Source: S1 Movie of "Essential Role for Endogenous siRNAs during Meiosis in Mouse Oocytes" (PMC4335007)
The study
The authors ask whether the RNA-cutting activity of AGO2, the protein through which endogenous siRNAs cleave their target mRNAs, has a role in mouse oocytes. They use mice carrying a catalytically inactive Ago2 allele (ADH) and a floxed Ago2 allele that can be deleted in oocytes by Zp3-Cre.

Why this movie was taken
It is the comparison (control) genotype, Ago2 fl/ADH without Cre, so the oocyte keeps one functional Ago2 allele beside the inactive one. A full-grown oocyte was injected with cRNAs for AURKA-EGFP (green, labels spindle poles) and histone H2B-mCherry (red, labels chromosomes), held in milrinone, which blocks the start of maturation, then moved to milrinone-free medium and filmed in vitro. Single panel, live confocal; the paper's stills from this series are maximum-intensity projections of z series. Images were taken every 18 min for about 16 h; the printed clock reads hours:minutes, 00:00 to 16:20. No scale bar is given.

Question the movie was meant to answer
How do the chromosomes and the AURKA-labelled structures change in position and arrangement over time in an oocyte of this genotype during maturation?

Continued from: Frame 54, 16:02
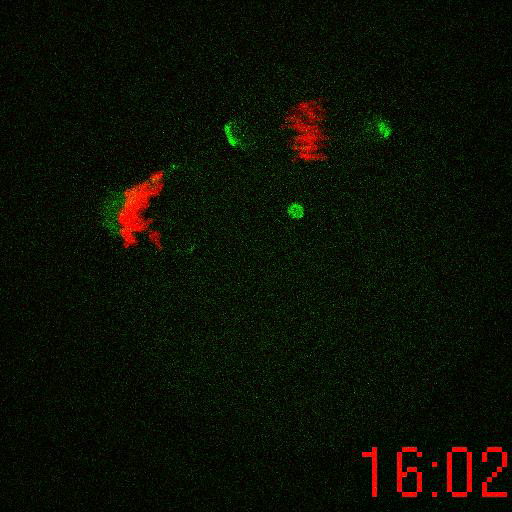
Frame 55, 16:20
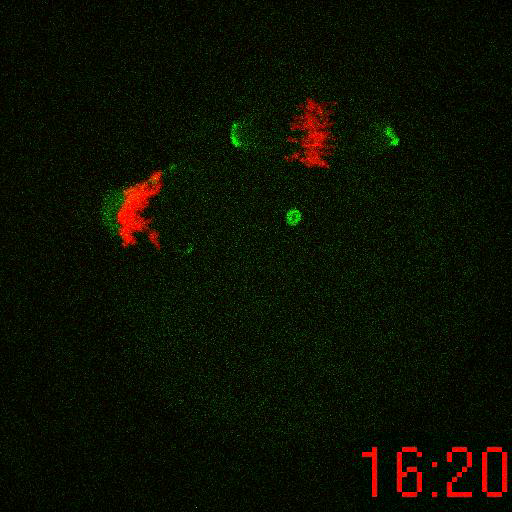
The oocyte is still holding at metaphase II as the series ends, the expected arrest while it waits for fertilization. Its H2B plate remains midway between the two AURKA poles, whose spacing barely changes, and no sister chromatids separate. A few chromosome ends or arms project toward the pole nearer the other set, but the plate stays whole, so this is probably small oscillation or a slight change of view rather than anaphase.

The spindle shifts only slightly, and the cytoplasmic AURKA focus shows its hollow centre more clearly without joining a pole. The other chromosome set stays clumped in place, flanked by two faint AURKA specks, and its diffuse AURKA persists, so the fading noted earlier has not continued.

This oocyte, with one catalytically competent Ago2 allele, therefore aligns its chromosomes, divides them once and rebuilds a stable bipolar spindle. One control oocyte cannot show that AGO2 catalysis is required for this.

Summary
This oocyte turns scattered, acentriolar AURKA-positive MTOCs into two poles, which organize its chromosomes for an unequal inheritance. At 00:00, diffuse chromatin lies beside one large MTOC near the cell centre. The chromatin condenses off-centre by 01:12 and resolves into about 18 visible bivalents by 02:06, while the MTOCs separate, then break up by 03:00. From 03:54 the fragments gather at opposing poles, probably through KIF11, dynein and NUMA, as known from other oocytes. The bivalents, many stretched as if pulled from both sides, form a shifting band for about six hours, as the pole axis turns to point at the nearby cortex. Homologues separate between 10:20 and 10:38, presumably after APC/C activation, and AURKA leaves the poles while its faint cytoplasmic signal holds. One set reaches the cortex by 10:56 and lies in a protrusion by 11:14, the forming first polar body. By 12:08 the other set scatters without decondensing. A new bipolar spindle appears by 13:02, its plate is compact by 13:56, and it turns nearly parallel to the cortex. The oocyte holds metaphase II until 16:20, as expected of EMI2-dependent arrest.

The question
The chromosomes go from diffuse, to individual bivalents, to a loose band between poles (04:20, 09:26), to two separated sets (10:38), to one polar body set and one metaphase II plate (12:26, 16:20). AURKA goes from one body, to fragments, to two unequal poles, fades at anaphase, then returns as two compact poles. The movie answers this clearly for order and arrangement. It answers position in the plane of view too, because AURKA-EGFP in the cytoplasm faintly outlines the oocyte: one set leaves in a polar body and the other stays. Depth, and the moment the polar body seals, are not shown. In the two companion movies of catalytically inactive oocytes, chromosomes linger near or beyond the poles and no anaphase occurs by 16:20. That contrast fits a role for AGO2 cleavage, but single oocytes cannot establish it.

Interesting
1. The oocyte enters anaphase I without a visibly tight plate, yet makes one in meiosis II. Alignment may be less strict in meiosis I, or the spindle was tilted; the shorter apparent pole spacing at 09:26 than at 16:20 favours tilt. Confidence is low. Three-dimensional tracking with kinetochore and MAD2 labels would test this.

2. Between 10:38 and 11:14 the whole anaphase spindle moves outward, beyond its own lengthening, and the cortex bulges only then. This resembles the actin-driven migration after anaphase onset described in other mouse oocytes (PMC6168559). Confidence is moderate, because rolling and depth are not excluded before 10:38. Actin and membrane labels with brief formin inhibition would test it.

3. A cytoplasmic AURKA body persists outside the second spindle and looks hollow at 16:20. It may be an MTOC held in reserve, with AURKA on its shell. The ring is clear, its role uncertain; EGFP overexpression could contribute. Endogenous AURKA, pericentrin and CEP192 staining, plus laser ablation, would test it.

4. Diffuse AURKA persists beside the polar body chromosomes, which build no obvious second spindle. The polar body may retain AURKA without organizing it, perhaps because regulators are unequally shared. Confidence is moderate for the difference, low for the cause. Tubulin and active-AURKA labels would test this.

